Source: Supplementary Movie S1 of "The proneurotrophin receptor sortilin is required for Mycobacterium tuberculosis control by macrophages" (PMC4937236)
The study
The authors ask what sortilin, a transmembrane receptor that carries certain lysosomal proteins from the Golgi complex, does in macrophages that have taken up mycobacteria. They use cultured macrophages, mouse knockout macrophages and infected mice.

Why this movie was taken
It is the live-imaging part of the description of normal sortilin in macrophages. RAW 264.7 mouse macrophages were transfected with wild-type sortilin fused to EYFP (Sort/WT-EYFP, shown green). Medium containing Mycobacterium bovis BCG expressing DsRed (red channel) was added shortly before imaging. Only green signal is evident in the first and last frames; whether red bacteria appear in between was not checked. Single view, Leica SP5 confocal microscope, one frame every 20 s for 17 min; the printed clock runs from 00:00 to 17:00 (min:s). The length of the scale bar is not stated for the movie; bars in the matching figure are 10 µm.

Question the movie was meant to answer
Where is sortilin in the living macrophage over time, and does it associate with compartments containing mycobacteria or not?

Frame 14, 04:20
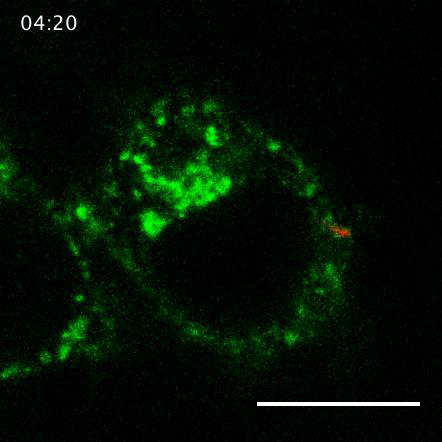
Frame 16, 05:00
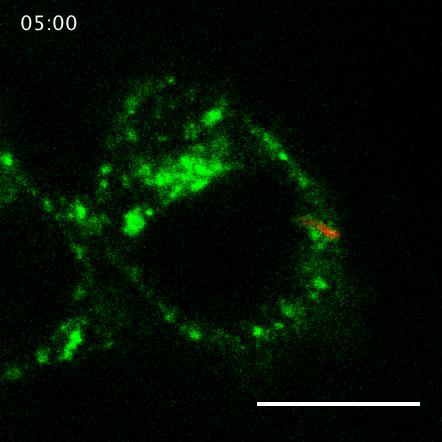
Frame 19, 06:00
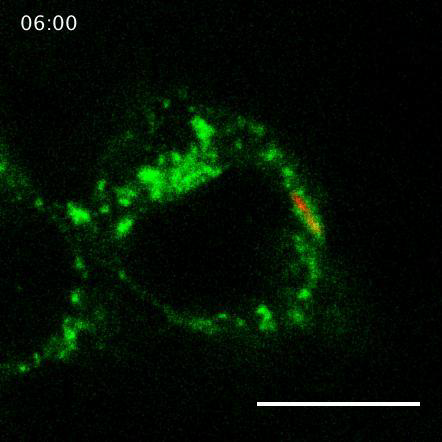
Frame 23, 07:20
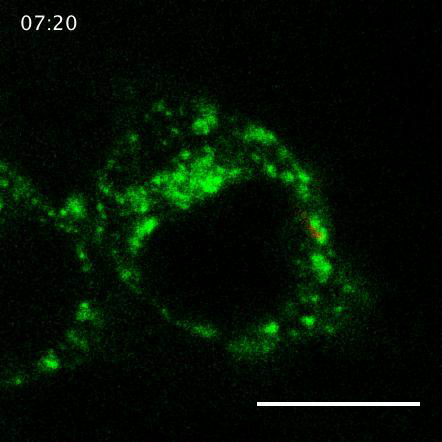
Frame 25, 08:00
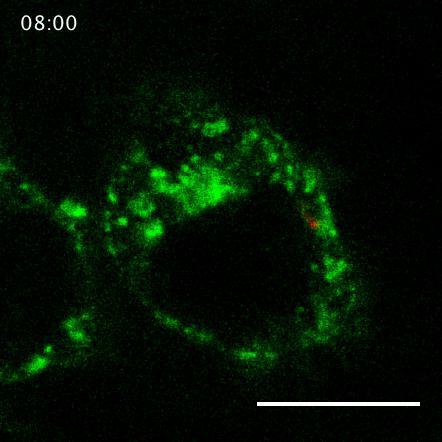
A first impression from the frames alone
The sortilin sheath appears while the cell edge is pulled in and vanishes as the edge spreads again. Frames: from about 04:40 to 06:00 the sortilin-lined margin beside the rod moves toward the nucleus, by roughly 1-2 µm if the bar is 10 µm. The rod swings from crossing the margin to lying along it. Two-sided Sort/WT-EYFP lining is present while this cytoplasm is thinnest (about 05:20-07:00). It becomes one-sided and is lost by 08:00 as the margin moves out past its earlier position. Inference: uptake may involve a local contraction and rebound that crowds endosomes against the new phagosome. Crowding could cause the sheath, or could promote docking and fusion. The notes rated crowding as the weaker explanation; this timing makes it stronger.

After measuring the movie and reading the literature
Sortilin coat coincides with inward edge movement
In one cell, a sortilin-rich coat formed around one bacterium while the nearby cell edge and the nucleus moved inward together, but a second inward movement brought no such coat and the cytoplasm was not lastingly squeezed, so crowding is a poorly supported cause.

The cause cannot be tested: the record is one bacterium in one cell, with two inward edge movements, and the strong coat accompanies one of the two. No actin, membrane or second endosome marker is present.

What is seen. Between 04:40 and 06:00 the edge beside the rod moves in by 1.6 µm, the rod turns from 25 to 57 degrees, and a bright lining appears on both sides. In frames 17-22 the weaker side is 78-94% lined; 0 of 1800 depth-matched placements elsewhere reach 75%. At a lower threshold 2.2% do. Bleed-through is too weak to explain it.

The nucleus moves inward by 1.5 µm and returns with the edge, as does the Golgi region, while the neighbouring cell moves little. It is not a rigid shift: the lower-right edge stays in place and the nuclear profile shrinks from 66 to 55 µm², so regional contraction or a focus change remains possible.

Thinning is not sustained. Nucleus-to-edge distance beside the rod dips from 3.1 to 2.65 µm at frame 18, which fits crowding at onset. It is then 3.3-3.5 µm in frames 20-22 with the lining still there, and about 2.55 µm in frames 24-25 as it goes. Sortilin density rises around the bacterium and little elsewhere. Some enrichment on the rod flanks already exists in frames 9-16, mostly before the edge moves.

Coverage does follow edge position closely (rho -0.86 in-plane), but a circular-shift test over all frames gives p 0.06, and the edge at the rod's own row gives p 0.37. In the second movement, frames 35-38, coverage is only 0.17-0.43; in frames 37-42 the rod matches its surroundings (0.40 against 0.39). The rod is deeper then, so the control is imperfect.

The loss is partly tilt: from frame 23 about 1.2 µm of rod stays in focus. Later in-plane frames confirm that the strong lining is gone. In frame 25 the bright band lies about 1.2 µm outside the rod, which suggests separation. At the rod the edge does not pass its earlier position; lower down it does.

The paper prints this cell in Fig. 1G, lined at 06:00 and not at 09:40, although its text says at least 15 min. I found no mention of edge movement there. The nearest opened parallel is transient Rab20 and Rab5 on RAW264 phagosomes; contraction at cup closure is also known.

Most likely, though inferred, ordinary vesicle recruitment coincided with a cell movement. What is left as new is that coincidence, once.

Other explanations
1) Local contraction crowds endosomes onto the phagosome, about 12%. For: the edge movement is regional (row 290 does not move), begins within 1-2 frames of the lining, thickness dips in 15-18, rho -0.86 with margin position. Against: nucleus co-moves, thickness back at 3.3-3.5 µm with lining present, thinnest at 24-25 as it goes, little density rise elsewhere, lining in 1 of 2 movements.
2) Focus or rod orientation shows the lining best when the rod lies flat, about 18% as the main cause. For: tilt at 23-28, nuclear profile area changes. Against: flat rods at 10-11 and 30-41 lack the strong lining.
3) Shared cause (for example contraction at cup closure), about 10%: not testable.
Stage drift: unlikely as the main cause (neighbour moves 4-6 px; part of the edge stays put). Bleed-through: excluded.

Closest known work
PMC4937236 (opened): the same cell. It shows the lining and its absence at 09:40; it gives no link to edge movement.
PMC3335809 (opened, passages; nearest in biology): in RAW264 cells Rab20 is transient on phagosomes, peaking about 5 min after internalization, and Rab5 leaves within 6 min. Same: minutes-long early coat. Differs: IgG erythrocytes, Rab proteins, no mechanics.
PMC8585483 (opened, passages): target constriction, myosin-II in cup closure. Same: contraction in uptake. Differs: IgG particles, no endosome coat.
PMC7948798 (opened, passages): sinking uptake and retracting ruffles. Differs: no endosomal marker.
PMC7744523, PMC10356898 (abstract openings only): F-actin loss before phagosome-lysosome fusion; endosome delivery to cups.
Left as new: only a temporal coincidence, in one cell, of the coat with one edge-and-nucleus movement.

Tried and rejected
My first draft called this a whole-cell lurch; withdrawn, because the lower-right edge stays near 360 px and the nuclear profile shrinks.
Stage drift; bleed-through; general crowding (depth-matched null; the same measure finds the visible lining); thin cytoplasm at rows, by ray and at the rod.
Circular-shift test: margin at rows 234-246 p 0.06; margin at the rod's own row rho -0.37, p 0.37; nuclear position p 0.14; nuclear area p 0.89; rod depth p 0.29.
First null unusable, redone. In the looser null 3.6% of placements in frames 9-16 reached 0.75, so isolated two-sided patches do occur in thin cytoplasm.
Order: nuclear shift is earlier, margin and strong lining change together at 16-17; 20 s sampling cannot order them. Lining falls at 23, before the edge is back, but the rod tilts then.
Not possible here: actin, myosin or membrane reporter, inhibition, inert endosomal marker, more bacteria.

